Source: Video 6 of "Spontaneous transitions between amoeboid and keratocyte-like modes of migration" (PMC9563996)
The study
The authors film single Dictyostelium cells crawling on glass, compare two types of locomotion (amoeboid, driven by pseudopodia, and fan-shaped, keratocyte-like), and measure cell outline and F-actin over time, alongside a mathematical model. The cells are the non-axenic strain DdB with a knockout of axeB, which encodes the RasGAP NF1; this raises Ras activity. They were starved for several hours to start development before imaging.

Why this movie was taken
It is a supplementary example of one cell that the authors class as fan-shaped, used to look closely at its leading edge. Single panel, one cell. Green is Lifeact-GFP, a marker of filamentous actin (brighter means more F-actin). Laser scanning confocal microscope, 488 nm excitation, 63x or 40x oil objective (which one is not stated for this movie). One frame every 4 s, 104 s in total; the printed clock reads minutes:seconds, 00:00 to 01:44. Scale bar 5 µm.

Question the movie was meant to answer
How do the cell outline and the F-actin signal, particularly at the leading edge, behave over time in a fan-shaped cell?

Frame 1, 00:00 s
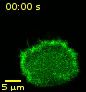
This Dictyostelium cell crawls by polymerising branched actin against its membrane, while myosin II-driven contraction, in other work, retrieves the rear. Ras and PI3K signalling normally switch on actin assembly in small, short-lived cortical patches, giving an amoeboid cell its separate pseudopodia. In growing cells, losing the RasGAP NF1 enlarges Ras-marked ruffles without a measurable rise in total Ras-GTP (PMC4374526), so active domains probably spread and persist locally. In other fan-shaped Dictyostelium cells a broad travelling actin wave stays pressed against the front membrane and pushes it steadily (PMC8666840). The movie asks whether such a front is a steady actin band or is continually rebuilt from smaller, fluctuating protrusions, and how the outline follows.

At the start the cell is spread to roughly 18 by 15 µm, and Lifeact reports a cortical F-actin band about 1–2 µm deep along the upper margin and both flanks. The lower margin has little F-actin, so it is probably the rear, though one frame cannot prove direction. The band is already uneven: denser clusters alternate with weaker stretches, and the upper edge bulges in steps, suggesting local differences in assembly. A faint, thin process projects from the upper left shoulder, probably a filopodium; a retraction fibre is possible if that edge has withdrawn. The interior holds diffuse signal, probably mostly unbound or G-actin-bound Lifeact, with a modest patch near the lower right.

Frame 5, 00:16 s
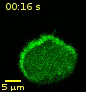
The cell now shows its polarity: actin assembly pushes the F-actin-rich side forward by about 1.5–2 µm, mostly in the first 8–12 s, and the actin-poor side follows by roughly 1 µm at its lowest point and nearly 2 µm at the rear right, mostly from 8 s on, confirming it as the rear. That short lag fits protrusion leading and contraction or membrane tension retrieving the back, though myosin is not visible here.

The front persists as a band, but its parts advance unevenly. The indented upper left shoulder fills in within about 8 s and becomes the densest F-actin stretch by 16 s, while the central bulge sharpens into a blunt apex and then nearly stalls. Clusters reshuffle between frames, consistent with local rounds of assembly and disassembly, although single filaments cannot be followed. The right flank loses F-actin down to its shoulder while the left flank keeps its band, so the active domain is probably shifting leftward. The thin process disappears by 4 s as the edge there advances, making a filopodium likelier than a retraction fibre.

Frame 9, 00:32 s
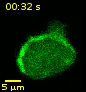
The cell breaks the evenness of its broad front by pushing out a separate lobe just right of the apex. The apex stays nearly stalled until 24 s; the lobe bulges about 1.5 µm by 28 s and by 32 s reaches about 4 µm beyond the old edge. Its Lifeact signal is only about half that of the cell interior and it lacks a dense rim, while the F-actin band persists at its base, more diffuse than before. A band left at the base recalls the actin scar of a bleb, but Dictyostelium blebs usually appear in under a second (PMC5051935), whereas this lobe grows over about 8 s at roughly 0.5 µm/s. Its weakness also suggests that it is thinner than the optical section, or partly above it, so a thin actin-driven sheet is likelier than a full-thickness, pressure-filled bleb.

Elsewhere, the cell fills the dip between apex and right shoulder by about 24 s, and the left flank condenses its F-actin while edging outward. The earlier leftward shift therefore now looks too simple: activity is redistributed across several sites. The rear follows by about 1.5–2 µm.

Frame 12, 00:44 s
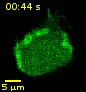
The cell completes its lobe and breaks its front into separate actin domains. The lobe extends another 1.5 µm by 36 s, reaching some 5–6 µm beyond the original edge, as the F-actin band opens beneath it and leaves its neck continuous with the cell body. By 44 s the rest has split into a left-flank strip, a ring about 2–2.5 µm across, a short bar by the apex and a right-flank patch. Probably actin is disassembling between sites where Ras-driven assembly persists.

The lobe then narrows by about a third, sprouting a filopodium-like spike about 2.5–3 µm long at 44 s. Its right edge withdraws and leaves a faint thread in place, probably a retraction fibre, so the lobe had probably touched the glass. Blebs rebuild a cortex within seconds (PMC5051935); no dense rim forms here, so a thin actin-driven sheet fits better.

The left shoulder juts out first, then the ring appears beside it. It may be a macropinocytic cup, which NF1 loss enlarges in growing cells (PMC4374526), but no uptake is visible. Meanwhile the front left of the lobe advances by up to 2 µm and the rear follows by about 1–1.5 µm, so locomotion tolerates a discontinuous front.

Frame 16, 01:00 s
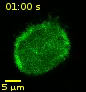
The cell rejoins the domains left of the lobe, then lets much of the front band thin. By 48 s new F-actin fills the notch beside the left shoulder and links left flank to apex, while the right patch spreads into an arc that later extends toward the right rear. Spreading Ras activity, sustained without NF1, probably recruits actin assembly in these gaps, though Lifeact cannot show Ras. The gap at the lobe never becomes dense, and from 52 to 60 s the band also weakens at the front left and apex, so the repair is incomplete.

The front advances about 1–2 µm, with a marked step at the left shoulder and apex from 52 to 56 s as the band dims; the dense lower-left strip barely moves outward. F-actin density therefore does not predict local speed. The rear lags, moving about 0.5 µm at its lowest point and 1 µm or more on the right, so the cell's footprint, without the lobe, grows by about 5%.

The lobe shortens as the advancing front overtakes its base, leaving thin threads that stay fixed on the glass, which supports retraction fibres. The ring disappears by 48 s without a visible internalised vesicle, making a brief ruffle likelier than a productive macropinocytic cup.

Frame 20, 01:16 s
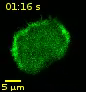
The cell finishes absorbing its lobe, then passes through its weakest front. The advancing edge reaches the lobe's remnant, reducing it to a few short spikes. A modest rim spans the former gap at 01:04–01:08 and then thins again; at 01:12 the front left dims too, leaving less than half of the front with a clear band, before it partly returns by 01:16. The front therefore stays broad in outline while its actin is lost and rebuilt in pieces.

On the left flank F-actin is redistributed. The dense lower-left strip persists until 01:08; by 01:12 there are separate clusters there and at mid-flank, and by 01:16 the mid-flank one dominates, which suggests loss and new assembly more than one patch sliding forward. On the right, the patch condenses nearer the front while the arc toward the rear fades only slightly. Ras-driven domains shutting down and restarting nearby could explain both.

The apex nearly stalls, while the upper left shoulder advances about 1–1.5 µm and the left flank widens. The rear right retracts by 1–2 µm and becomes slightly concave, perhaps from local contraction or tension, while the lowest point barely moves.

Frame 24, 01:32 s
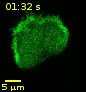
The cell restores a broad front by driving F-actin assembly into its lagging front left, so the fan shape looks like something repeatedly rebuilt. The notch beside the upper left shoulder fills by 01:24, when a nearly continuous F-actin band reaches the right flank. That side then advances most, about 2.5–3 µm overall with the main step at 01:24–01:28, while its band deepens to roughly 2 µm and then slows. Here density rises with advance, unlike the thinning at 52–56 s. The mid-front band soon loosens, and by 01:32 a cluster sits behind the edge, perhaps a folding ruffle.

The left flank divides: F-actin strengthens at the shoulder, weakens between, and condenses into a thin rearward strip, so its loss from the rear left corner was brief. Because this flank barely moves outward, the strip may be tensed, contractile cortex more than protrusion.

The rear, nearly stationary at its lowest point before, now retracts about 1.5–2.5 µm, consistent with stored tension being released. A dim, actin-poor zone deepens inside the rear margin. In other fan-shaped Dictyostelium cells a myosin II band lies between the actin wave and the rear membrane (PMC8666840), so contraction there is a reasonable guess. A thinner or lifted rear would also look dim.

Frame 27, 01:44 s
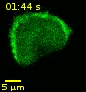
The cell ends with its F-actin front closed into one broad arc from left flank to right, showing again that it restores the fan after local breaks. The cluster behind the mid-front edge is gone by 01:36, as a thin rim reforms, so a ruffle that dispersed is plausible. The slanted upper left shoulder then advances about 1.5 µm and rounds out. By 01:44 its band is looser and dimmer than at 01:40, while F-actin condenses at the apex.

The left-flank band reconnects and thickens to about 1.5 µm, moving out about 0.5 µm mid-flank by 01:40 while staying dense down to near the rear left corner; my contractile-cortex reading is therefore weakened there. The rear retracts 1–1.5 µm, and the dim zone inside it darkens further, to about a third of the interior signal, giving a sharply two-sided cell: dense arc ahead, actin-poor back.

Between 01:40 and 01:44 a small, weakly labelled point emerges about 1 µm beyond the dense right-flank band, perhaps a pressure-driven bulge or new pseudopod. The fan shape is probably a persistent domain, or wave, of fluctuating assembly held against the front, not a steady actin band.

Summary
The cell appears to crawl by assembling F-actin along a broad arc of its edge, while contraction or membrane tension probably retrieves the actin-poor rear. In other fan-shaped Dictyostelium cells such an arc is a travelling actin wave held against the front membrane (PMC8666840); loss of NF1 probably lets Ras-active domains spread locally, but this movie shows only F-actin. At 00:00 Lifeact marks an uneven band along the front and flanks. The front leads the rear by 00:16. A weakly labelled lobe appears at 00:28, reaches 5–6 µm beyond the old edge by 00:36, then narrows and is absorbed by about 01:12. The band opens beneath it and splits into separate domains by 00:44. The left domains rejoin by 00:48, but the front band then thins and is weakest at 01:12. F-actin fills the lagging front left by 01:24, where the edge advances 2.5–3 µm, and the delayed rear retracts. At 01:44 one broad F-actin arc faces a flattened, actin-poor rear. Overall the cell moves roughly 9 µm, about 5 µm/min, and stays wider across its path (18–20 µm) than long (14–16 µm).

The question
The movie answers it partly. The outline keeps a broad front and an actin-poor rear, but it is not a rigid fan: one small protrusion grows and decays at the front, the lowest part of the rear stalls from about 00:44 to 01:16, and the edge advances in local steps. Front F-actin is a persistent but fluctuating band about 1–2 µm deep, with clusters changing between 4 s frames. A clear band lines nearly all of the front until 00:28, less than half at 01:12, and most of it again from 01:24. Thus this front is repeatedly rebuilt, and the lobe does not end the fan shape. One cell, one optical plane and 104 s cannot establish periodicity, molecular cause or how it differs from amoeboid cells.

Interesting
First, the lobe has about half the interior's Lifeact signal, no dense rim, grows over about 12 s and leaves threads fixed on the glass. Dictyostelium blebs usually appear in under a second (PMC5051935), so I favour a thin, adhering actin-driven sheet, with moderate confidence. Fast volumetric imaging with membrane and myosin II markers, plus Arp2/3 or myosin inhibition, would test this.

Second, F-actin density does not predict local advance along the front: the band dims during the 52–56 s step but deepens during the 01:24–01:28 advance. Yet the whole cell is slowest, about 4 µm/min, from 00:48 to 01:16, overlapping its weakest front, and moves about 7 µm/min from 01:16 to 01:36 as the band returns. Assembly, retrograde flow and adhesion may vary locally. I am moderately sure of the mismatch, less of the global link. Edge-velocity kymographs with speckle or photobleaching measurements could test it.

Third, the cell's body tilts more than its path turns. Its long axis rotates by up to about 30° by 00:56 and partly returns, and the actin-poor arc shifts only slightly toward the rear right, while the path bends about 10° the other way. Shape and travel direction are therefore loosely coupled here, and a turn is not shown. From about 01:16 a dim zone deepens inside the rear; it may lie where myosin II gathers in other fan-shaped cells (PMC8666840), or may be a thinner rear. Ras, PIP3 and myosin II reporters, over longer tracks, would show which changes first.

